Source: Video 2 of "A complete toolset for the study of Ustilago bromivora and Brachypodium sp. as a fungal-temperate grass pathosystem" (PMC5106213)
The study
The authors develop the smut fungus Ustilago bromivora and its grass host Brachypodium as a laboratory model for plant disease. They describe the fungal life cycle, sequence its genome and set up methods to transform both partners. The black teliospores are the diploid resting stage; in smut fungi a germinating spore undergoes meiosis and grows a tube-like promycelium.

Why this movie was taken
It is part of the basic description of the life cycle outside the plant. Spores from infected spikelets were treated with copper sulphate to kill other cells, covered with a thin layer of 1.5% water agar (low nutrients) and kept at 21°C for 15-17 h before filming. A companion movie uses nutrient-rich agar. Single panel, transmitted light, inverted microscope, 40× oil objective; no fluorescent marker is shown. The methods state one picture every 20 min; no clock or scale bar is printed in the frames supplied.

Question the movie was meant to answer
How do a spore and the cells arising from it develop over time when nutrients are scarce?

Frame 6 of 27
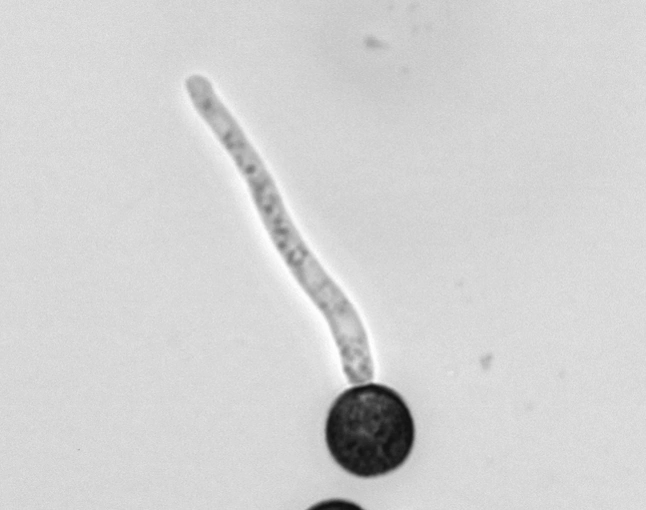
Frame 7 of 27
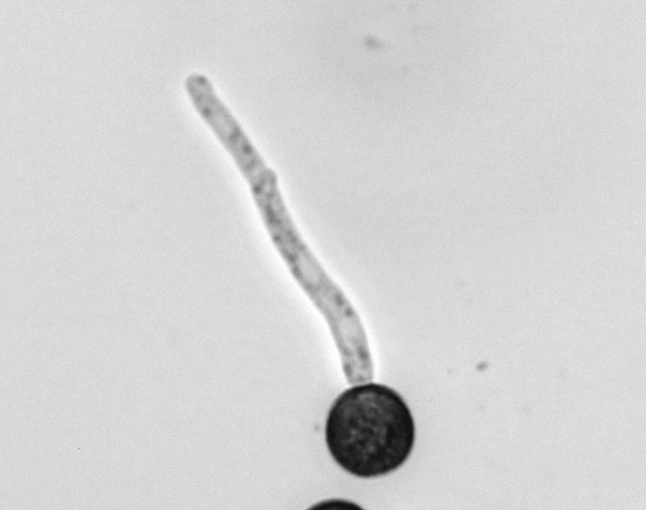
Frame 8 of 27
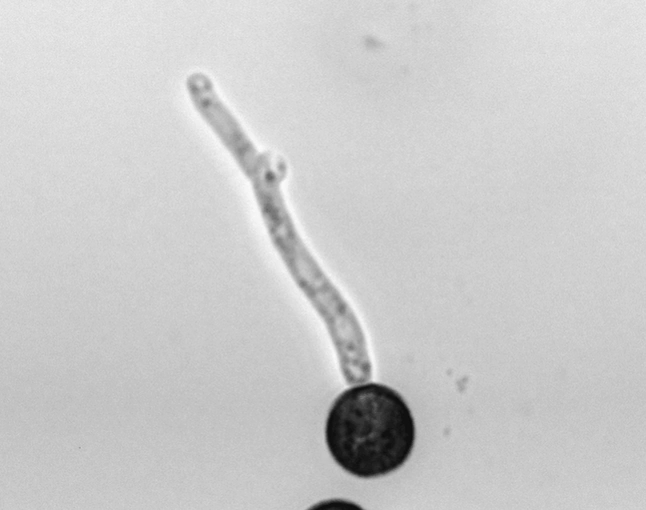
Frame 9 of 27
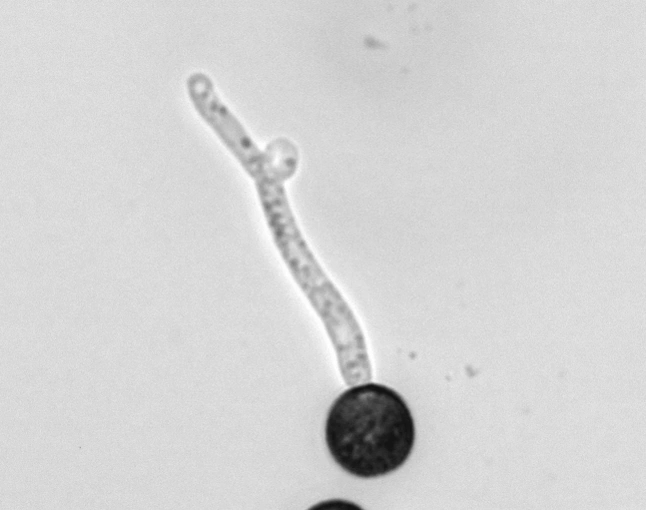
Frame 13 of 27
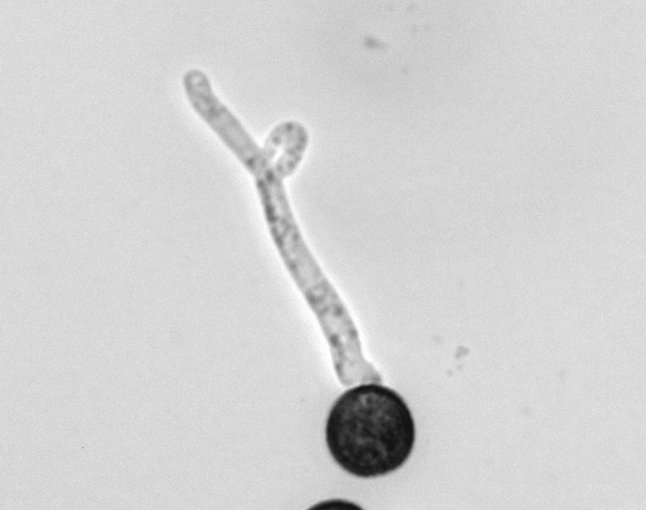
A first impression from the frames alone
Possible sister-cell mating: two neighbouring lobes close into a loop within about 20-40 min, without sporidia. Seen: the flank is smooth in frame 6, bulges in frame 7, carries a cleft open to the medium in frame 8, and has an arch around a bright gap in frame 9. The arch stays attached at both ends to the last frame. Known from other smuts: adjoining haploid promycelial cells can join across a septum. Inference: partners born next to each other would need almost no search, which would explain the speed, and on poor medium this would skip the sporidial stage. A single lobe curling back onto the tube is the main alternative; the septum between the limbs and an open pore are not resolved.

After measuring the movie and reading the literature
Neighbouring smut cells seem to join by loop
In the one germinating smut spore filmed on nutrient-poor agar, a closed loop forms on the side of its tube, and the source paper already reports such loops as mating between two neighbouring cells.

First, the limits. Nothing in this transmitted-light movie tests whether a pore opens, whether nuclei pass, or whether the two partners differ in mating type. My test for a septum between the limbs is inconclusive. The counts are one loop in one germling on poor agar and none in the one promycelium that could be followed on rich agar.

The observation itself holds. The flank is smooth in six of six early frames, a single bulge appears in frame 7, and frame 8 shows two limbs with a bright cleft between them in five of five rows measured. By eye an arch closes over the cleft in frame 9; by density it becomes solid in frames 10-11. The loop then stays in every frame to the end. The outgrowth covers 37, 250, 610 and 1059 px in frames 7-10, 1396 px in frame 13 and only 1554 px in frame 27. The slit inside it varies far less than the cytoplasm around it, so it is a fixed gap and not a moving vacuole. Drift is about one pixel.

The reader's timing of 20-40 min is therefore a little short if solid closure is required: it is two to four intervals of 20 min from the first bulge, with no printed clock.

The best explanation is mating between two neighbouring cells of the same promycelium. Two limbs, an open cleft and later closure fit it. A pale band between the limbs appears in 15 of 15 later frames. Against it, frame 7 shows only one bulge, no septum stands out at that place before the loop, and the septum-position test failed on the clear mid-tube septum. One lobe curling back, or fusion of neighbours regardless of mating type, remains possible. I put mating at about 0.85.

Most of that confidence comes from the source paper, which already reports the event. Its Figure 1 legend describes intratetrad mating between two adjacent promycelial cells through a loop-like structure under low nutrients, and Figure 1D shows a stained septum with DAPI-positive cytoplasm passing around it. The text cites this movie for it and argues that looping to a conjoined neighbour would follow from the mating-type bias. The other mating figure shows plate and progeny tests, not this structure.

What is left is the order and rough timing of closure in one germling. It is a small detail of a reported event, and I score it low.

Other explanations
1) One lobe from one cell curls back and touches or fuses with the tube. For: single bulge in frame 7; the left limb in frame 8 is broad and could be the tube wall displaced. Against: two separate limbs with a cleft between them in frame 8. About 0.09 as a non-mating event; unequal contribution of two mating cells is not excluded. 2) Fusion of neighbours regardless of mating type (self-anastomosis). Same shape expected; needs mutants or genotyping, not available. About 0.04. 3) Ring-shaped bud or vacuole-filled branch. Against: the slit is fixed and follows on from an open cleft. About 0.02. 4) Focus or lighting artefact. Against: 19 of 19 frames, about 1 px drift. Under 0.01.

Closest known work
PMC5106213 (source paper, opened): same species, medium, movie and interpretation; left over are only the order of events and the approximate closure time in one germling. PMC7559581 (opened, U. hordei): separate basidiospores of opposite mating type mate by conjugation hyphae, so not within a promycelium. PMC4081819 (opened): mating of free haploid yeast cells in smuts in general. PMC2020487 (opened): no match for tetrad, promycelium or conjugation tube. Cited by the source paper and not opened: Hood and Antonovics 2000, Antonovics and Abrams 2004, Nielsen 1968.

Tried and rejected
Enclosed-hole threshold: found no reproducible hole at the slit, picked up granule gaps. Slit brightness alone: the phase halo gives 1.02-1.07 in the same window before the loop. Per-frame septum position: failed its positive control. Pre-loop septum at the junction: not distinguishable. Base-area count: unusable in frame 8 (1607 px, lighting dip). Literature searches for older promycelial fusion in other smuts returned nothing closer. Side note, not scored: this germling shows a mid-tube septum and a later outgrowth at the spore mouth, so it may have more external cells than the two the paper calls the majority case.

